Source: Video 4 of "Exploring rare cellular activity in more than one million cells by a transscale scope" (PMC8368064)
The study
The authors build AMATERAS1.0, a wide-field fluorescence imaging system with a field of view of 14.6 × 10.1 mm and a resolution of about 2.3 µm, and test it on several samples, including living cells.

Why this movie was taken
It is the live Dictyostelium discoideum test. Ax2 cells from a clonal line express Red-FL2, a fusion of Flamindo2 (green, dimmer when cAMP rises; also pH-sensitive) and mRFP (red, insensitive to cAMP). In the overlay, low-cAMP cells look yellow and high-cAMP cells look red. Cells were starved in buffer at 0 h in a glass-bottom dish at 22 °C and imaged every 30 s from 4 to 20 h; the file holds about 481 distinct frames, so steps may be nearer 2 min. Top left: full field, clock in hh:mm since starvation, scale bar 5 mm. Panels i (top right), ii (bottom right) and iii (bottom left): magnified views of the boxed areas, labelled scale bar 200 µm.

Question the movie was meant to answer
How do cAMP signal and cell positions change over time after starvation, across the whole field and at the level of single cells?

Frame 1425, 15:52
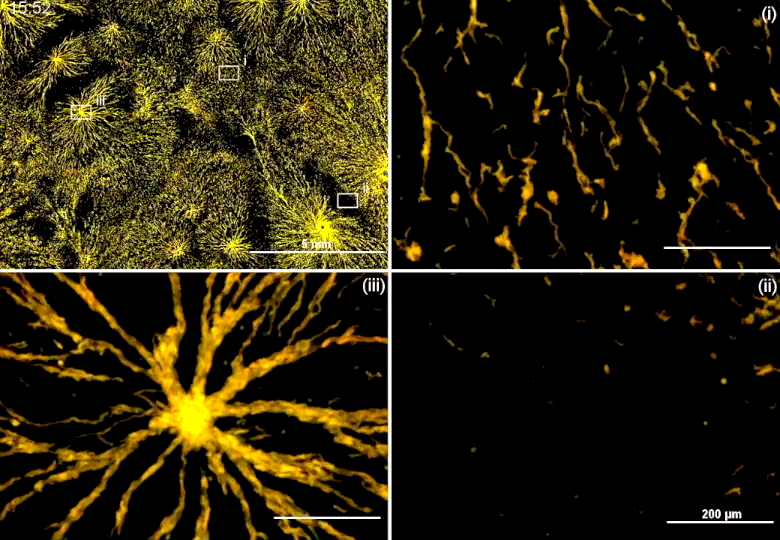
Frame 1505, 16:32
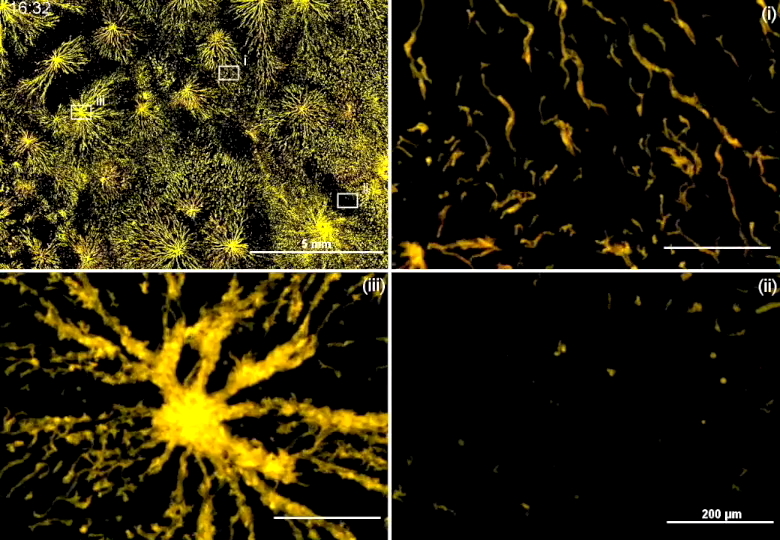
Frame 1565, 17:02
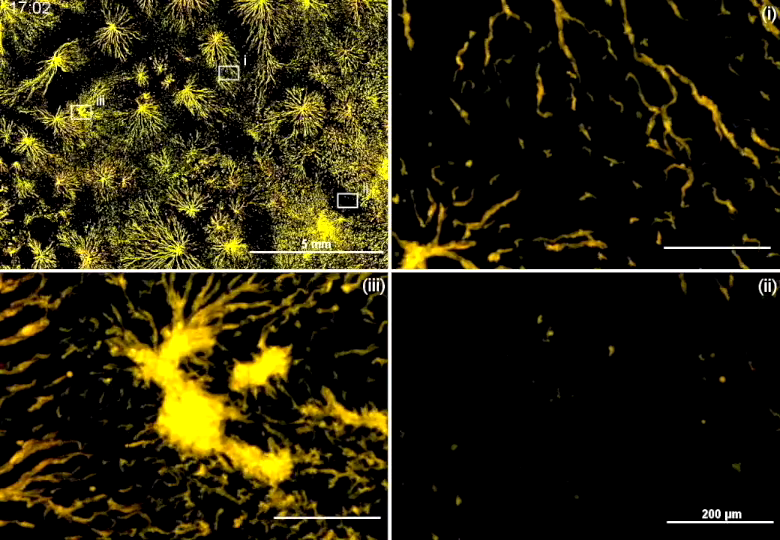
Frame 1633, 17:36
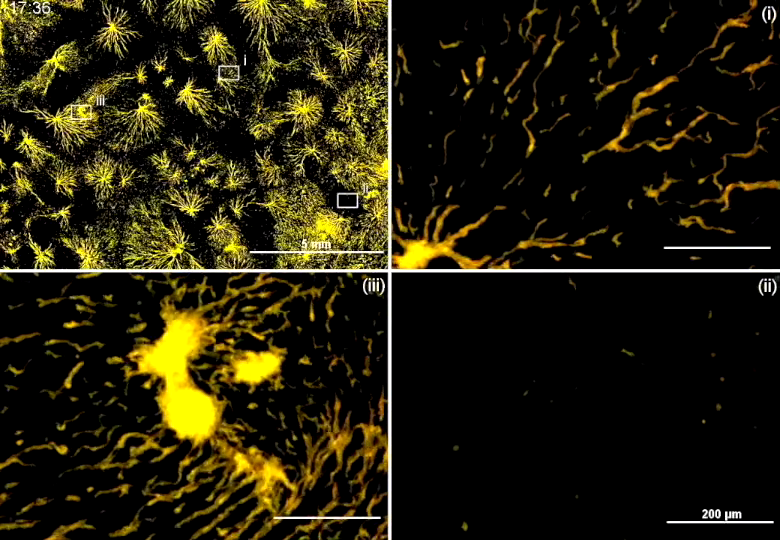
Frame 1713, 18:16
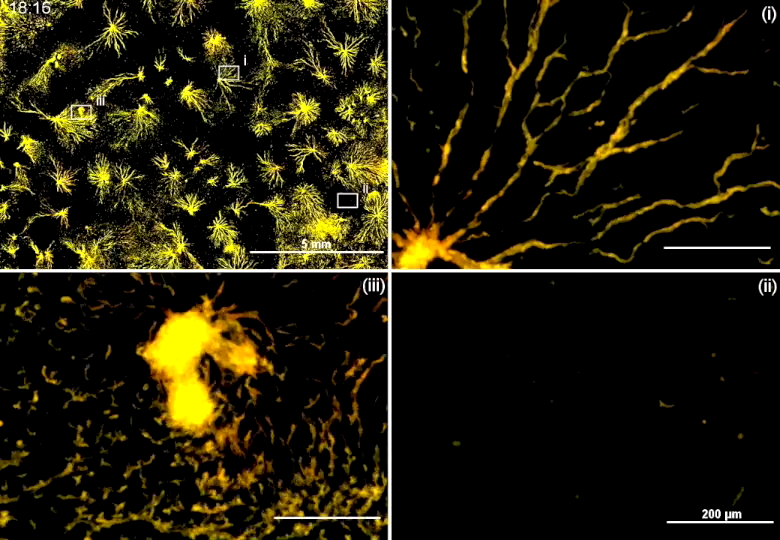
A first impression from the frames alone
Merging streams enclose a cell-free hole, and this ring-like arm later becomes the mound's second signalling source. Seen: by 16:20 to 16:32 two thick upper streams have fused beyond their base and enclose a small hole. At 16:48 the rim of that hole has high cAMP, while the brighter core does not visibly match it. The arm then compacts into the upper lobe. By 18:06 and 18:14 this lobe rises before the reattached arm and the cells to its right. Known: excitable waves can circulate around an inexcitable hole. Inference: fusing streams could create a closed conducting path that traps a wave, so a pacemaker would arise from tissue geometry and not from special cells. The lower lobe also forms a loop by 20:00, though no wave has been shown circling either ring. The mound lost its common rhythm in the same period (16:08 to 16:32), which fits a second rotating source.

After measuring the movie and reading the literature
Holed mound arm sometimes leads cAMP pulses
In one slime-mould mound, two merging streams enclosed a hole for about half an hour; afterwards that arm led some of the mound's cAMP pulses (2 of 9 clearly), but no pulse was seen to go all the way round the hole, and the clear leads came once the hole had gone.

First, what could not be shown. A wave trapped round a hole must complete a circuit. None was seen, 30 s data are not in the files, and the ring was not cut. This is one hole in one mound.

The hole is real. Two upper streams bridge at 16:26-16:28, the gap shrinks from 772 to 497 px by 16:44, strands cross it from about 16:46, and only fragments remain by 16:58.

Before it forms, the arm shares its onset with the lower mound in 7 of 7 pulses (15:04-15:56), and at 16:14 it follows its surroundings. While the hole is open two pulses cross the arm: base of the left arm 16:44, NW 16:46, N/NE 16:48; then SW 16:50, NW and the mound's left edge 16:52, N/NE 16:54. They exceed quiet-period noise and keep their order at other settings. So the 'high rim' at 16:48 is one phase of a moving pulse.

That order resembles a clockwise circuit of about 6 minutes. But both pulses fade down the right limb, which stays near baseline at its base at 16:48-16:50 although it can reach -0.24 at 17:04. The 16:50 pulse spreads both up the arm and down the mound, like a point source. The rim is then quiet at 16:58-17:02, and the next pulse appears on several sides in one frame.

Does the arm become a source? Of 9 pulses from 16:46 to 18:24, it leads cleanly in 2 (17:04, 17:28), ties in 2 (18:14, 18:24) and is preceded by one frame somewhere in 5. At 18:06 and 18:14 cells to the right do follow by one frame, as first reported, but upper-right cells tie, and the lower mound edge precedes 18:06. Both clean leads fall after the hole was lost, which argues against a trapped wave sustaining them.

I favour occasional local starts in the dense fused arm (45%), with pulses imposed from the left or lower mound next (30%) and brief circulation third (15%). The left field has its own 8-min rhythm and may have set off the first pulse. The cause of any local start is untested, and the clipped core could hide an origin.

The paper analyses pulses to 9 h and shows this mound only before the hole; Figures 6, S6 and S7 do not bear on it. Rotating waves in loose mounds (PMC6345914) and contracting cell rings with circulating waves (PMC10027319) are known. What is left as new is a single description, with mechanism unshown.

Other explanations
1. Pulses imposed from a centre to the left, or from the lower mound (about 30%). For: the far-left field pulses at 16:36, 16:44, 16:52, 17:00, 17:08, and left or lower-left regions precede the arm by one frame at 16:46, 16:54 and 17:42; lower right precedes 17:54 and the lower mound edge 18:06. Against: at 16:50, when SW fires, the left field is low (+0.08); the arm does not follow the 16:36 or 17:00 left pulses within a frame; 17:04 and 17:28 have no region one frame ahead.
2. Brief one-way circulation round the hole (about 15%). For: W, NW, NE, SW, NW, NE from 16:44 to 16:54 is a clockwise order returning after about 6 min, ending as the ring frays; inner S rim weakly negative at 16:46-16:50 (-0.05 to -0.12). Against: the lower right limb stays within about 0.03 of baseline at 16:48-16:50 though it can show -0.24; at most one and a half turns; rim quiet 16:58-17:02; 17:04 appears on several sides in one frame. It cannot sustain the later leads.
3. Display clipping or segmentation artefact (about 5%). For: red clips over most of the lobe. Against: order survives masking of clipped pixels, other thresholds, and green alone on clipped-red pixels.
Remaining 5%: something else, such as an origin inside the clipped core.

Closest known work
Nearest opened: PMC6345914, Flamindo2 imaging with rotational wave propagation in a loose mound and waves in streams. Same: reporter, stage, rotating waves. Differs: the passages read mention no hole closed by merging streams and no second lobe.
PMC10027319 (opened): wave circulation at the signalling centre sets frequency (period 5.5 falling to 3.5 min, radius about 100 to 20 um) and cells collect into a contracting ring. Same: closed ring, similar time scale. Differs: there the circulating wave makes the ring; here fusion makes it and circulation is not shown.
PMC6478855 (passages read): cAMP waves in streams and mounds, single and multi-armed spirals in a tgrB1/tgrC1 mutant.
PMC6408547 (abstract only): model with centres arising at higher cell density, in line with the preferred reading.
Left as new: one description of an arm with a stream-made hole that later leads some pulses. Searches for a stream-made loop or hole acting as a source gave no match.

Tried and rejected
Tests the trapped-wave idea needs: (a) a complete circuit: came out against, the right limb shows no descending pulse; (b) rim kymograph at 30 s: not possible, the movie has 2-min frames; (c) ablation of the rim: not possible; (d) the source ending with the hole: came out against.
The earlier claim that the arm 'becomes a source' was narrowed after the count in a check (2 of 9 clean leads, 5 of 9 preceded).
Angle kymograph: left rim masked by red saturation, replaced by a composite using green where red clips and region traces. A first full-panel version left no file. Full-field panel: too coarse. Large boxes in a check dilute the small 16:44 start at the arm base, seen only in the smaller box of a check. Lower-lobe loop, 19:26-20:00: no circling seen by eye.

